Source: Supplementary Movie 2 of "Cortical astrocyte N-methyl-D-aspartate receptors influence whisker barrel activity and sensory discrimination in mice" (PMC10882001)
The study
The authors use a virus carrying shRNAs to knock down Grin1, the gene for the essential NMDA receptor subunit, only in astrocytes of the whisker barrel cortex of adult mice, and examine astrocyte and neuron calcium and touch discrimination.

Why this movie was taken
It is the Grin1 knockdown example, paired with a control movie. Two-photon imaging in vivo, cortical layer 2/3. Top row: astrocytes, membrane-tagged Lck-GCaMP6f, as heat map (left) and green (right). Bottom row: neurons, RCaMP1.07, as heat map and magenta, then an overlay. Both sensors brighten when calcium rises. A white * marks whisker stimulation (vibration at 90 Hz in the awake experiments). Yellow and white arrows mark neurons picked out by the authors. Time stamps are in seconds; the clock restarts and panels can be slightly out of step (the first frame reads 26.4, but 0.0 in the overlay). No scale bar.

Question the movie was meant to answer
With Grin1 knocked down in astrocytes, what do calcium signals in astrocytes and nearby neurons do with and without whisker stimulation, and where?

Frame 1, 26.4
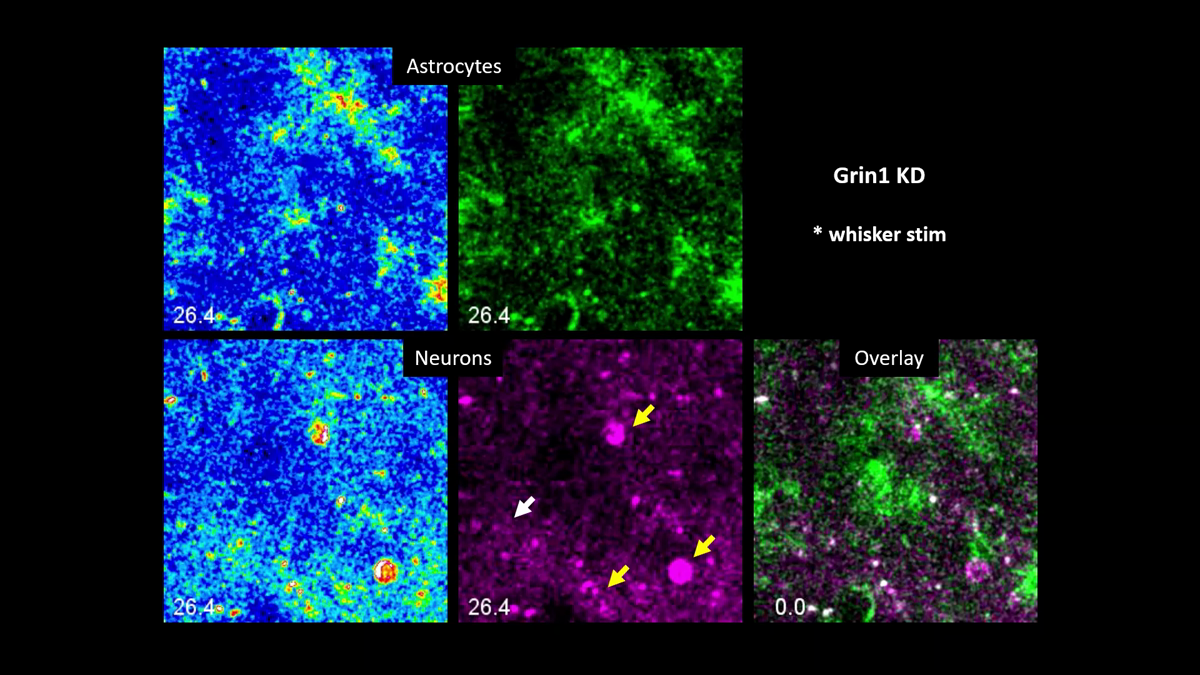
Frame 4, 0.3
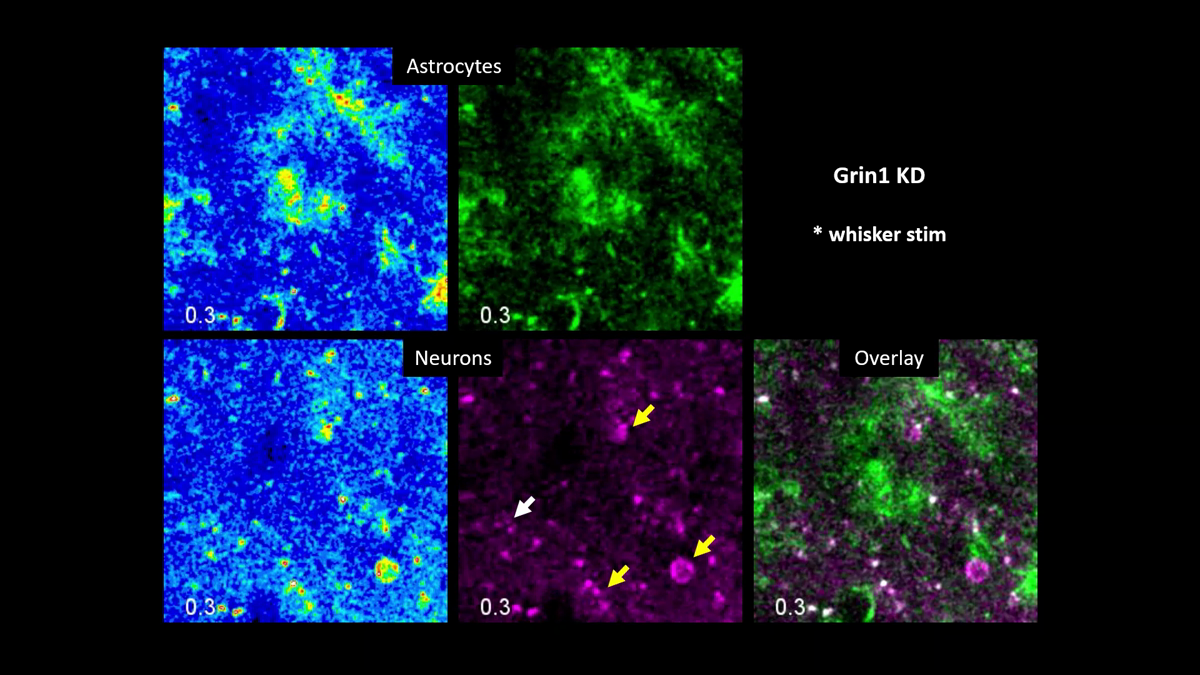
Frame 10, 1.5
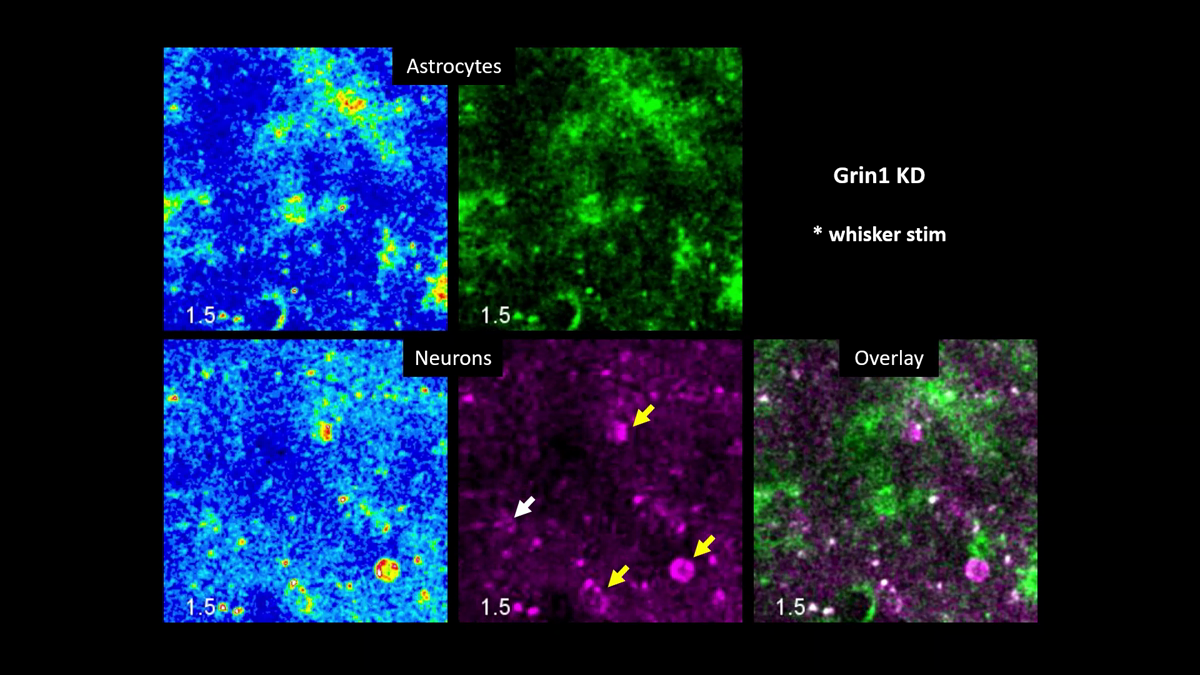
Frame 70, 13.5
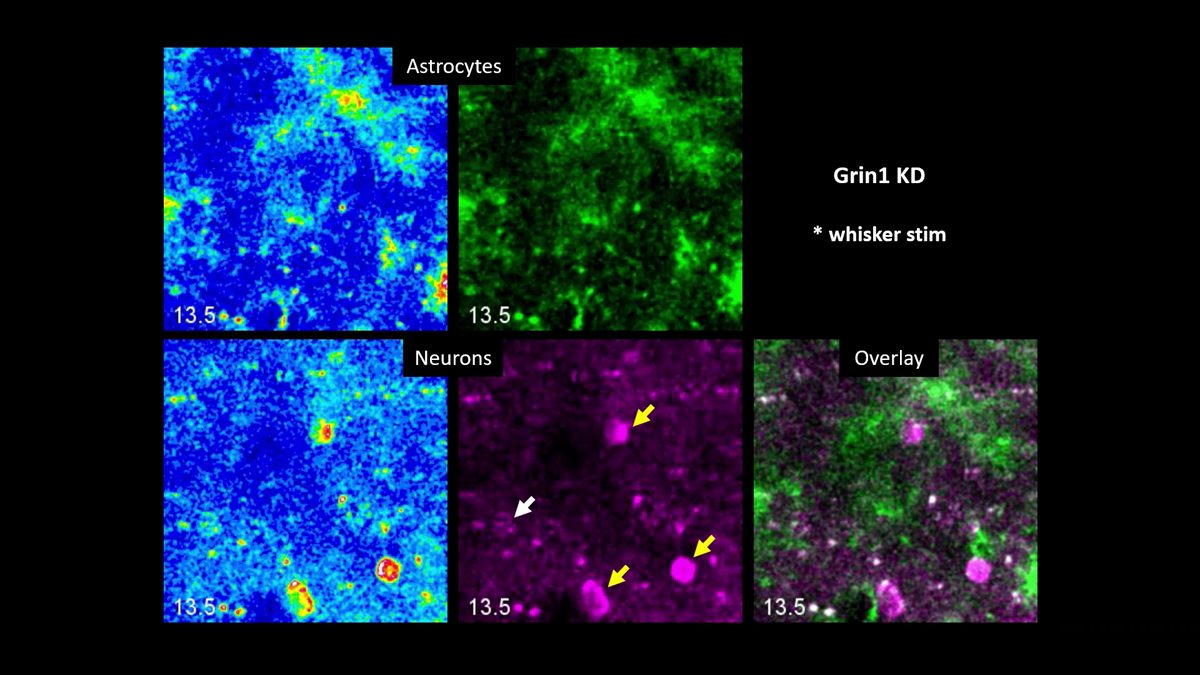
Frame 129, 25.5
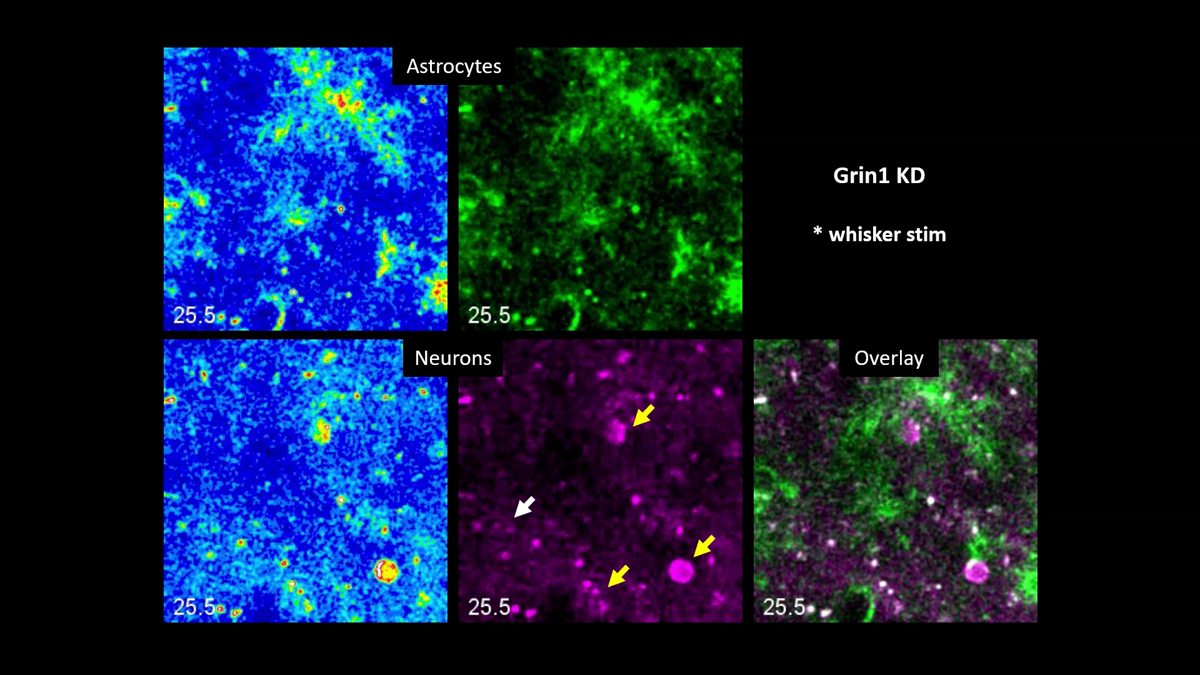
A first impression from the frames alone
Astrocyte events are ordered in space and time, like a slow wave through knockdown astrocytes. Frames: the central astrocyte is high at 0.0 and clears by about 1.5. A small patch between it and the upper astrocyte is clearer by 1.5. The upper astrocyte then flares from about 1 to a peak near 3.3. Patches beyond it peak near 4.8 and 6.6. The notes treated these as unsynchronised, but each successive site lies further along roughly the same direction. Inference: calcium may pass slowly between cells through gap junctions or ATP signalling with store release, without astrocytic NMDA receptors, and may run through touch onset. If so, the corner patches would continue an earlier event and not be a touch response. A few independent events could give the same order by chance.

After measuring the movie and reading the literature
Astrocyte flares look like separate events, not a wave
In one 26-second recording of mouse astrocytes with reduced NMDA receptors, five bright calcium patches seem to follow each other across the field, but once all ten early events are counted the order is what chance would give and nothing is seen moving between them.

The first reader saw astrocyte flares passing from the centre of the field to its upper right corner, and suggested a slow calcium wave that does not need astrocytic NMDA receptors.

What could not be tested comes first. There is one knockdown trial: the file is about nine loops of a 26.7 s clip. No unstimulated trial, raw-rate data or manipulation of gap junctions, ATP receptors or store release is available, so the mechanism is untested.

All five listed sites do brighten, at roughly the stated times. The central patch is brightest at the first frame, its onset unfilmed, and fades by about 2.4 s. The upper soma rises at 1.8 s and stays high to about 4.5 s. The corner patches start near 3.3-3.6 and 4.8 s. The patch between the two cells is faint and brightens twice.

The order in space does not hold up. Nothing travels: kymographs show patches that brighten and fade in place, and the central patch retreats away from the upper cell, then brightens again after that cell has flared. Five of the ten events in the first 10 s were left out. With all ten, distance and delay are unrelated (rho -0.08, p 0.66), and this stays so after dropping motion-prone events (n 8, 7 and 6). A wave joined by every site would have been found at each of these counts, and injected patches were found in the real pixels. The control movie also shows no order.

Some results point the other way. The reader's five sites alone are ordered, rho 0.70 to 0.86, p about 0.03, and the longer-lasting events lean the same way without reaching significance (p 0.07-0.18). But five were chosen from ten: when times are shuffled and the best five-site set is chosen, 72% of shuffles do at least as well. A wave joining only some sites is therefore not excluded, but nothing requires it.

Some flickers along the upper branch are probably movement. Corner A tracks the red channel at 0.61, so part of its rise may be movement, though it survives correction. One or both corner patches may answer touch; a single trial cannot say.

The paper reports no wave. It finds equal spontaneous microdomains in knockdown and control and fewer recruited by touch. Earlier in vivo work found that spontaneous cortical astrocyte events do not spread as waves at baseline, hardly depend on distance and are local spots in awake mice. The clip fits that ordinary picture.

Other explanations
1) Slow intercellular wave through gap junctions or ATP, with store release. For: order of the five chosen sites. Against: selection test, no front, wrong direction of central fading, centre rises again after the upper cell. Mechanism wholly untested. About 0.05, mostly for a partial link.
2) Corner patches are touch responses. For: corner A rises within smoothing error of stimulus onset (3.3-3.6 vs 3.9); corner B rises 0.9 s into it and ends before it stops. Against: n = 1 trial, and A's first detected rise is before the star. Compatible with the best explanation; about 0.35 for at least one patch.
3) Movement or focus shift. For: sideways shifts of up to 2.9 px at 4.2 s, 4.5 px at 13.2 s, 2.9 px at 15.3 s; corner A tracks the red channel at r 0.61, upper soma tracks sideways shift at r 0.53-0.56; bright/dark edges on the upper branch at 10.5, 12.9, 15 s. Against: centre, upper soma and corners survive motion correction; z shifts cannot be tested. About 0.8 for the upper-branch flickers, 0.15 for corner A, under 0.05 for centre and upper soma.
4) A shared driver such as arousal with different delays. No pupil or locomotion data; not testable; about 0.1.

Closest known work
Nearest: PMC387267 (passages opened): in vivo rat cortex, spontaneous astrocyte events do not spread as an intercellular wave in the absence of provoking conditions, and near and distant pairs correlate alike. Same: no distance-time order. Differs: anaesthetised juvenile rats, dye, no knockdown.
PMC2424136 (passages opened): L2/3 somatosensory astrocytes, pair correlation under 0.15 with little relation to distance, sporadic synchronous pairs. Differs: anaesthetised rat, dye.
PMC4632942 (passages opened): awake mouse L2/3 visual cortex, mostly spontaneous spot-like domains confined to parts of cells. Differs: area, no knockdown.
PMC5640625 (abstract only): waves in cultured astrocytes by gap junction and ATP after mechanical stimulation, the mechanism the reader proposed.
Left as new: nothing.

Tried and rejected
Counting later clock cycles as repeats: rejected, they are loops. The uncorrected 28-event list gave plane p 0.047 (onset) and 0.034 (peak) and step-length p 0.08; after motion correction and tighter masks plane p 0.26 and 0.24. First injected wave merged into one component and was uninformative; discrete injected patches worked, but were brighter than some real events and n was 12. Power simulation assumes every site joins the wave with 0.4 s jitter. Scripts in checks failed, a check returned nothing and was rerun lighter as a check. Control event list may hold a little label or edge residue; (31,46), next to the star, was dropped.

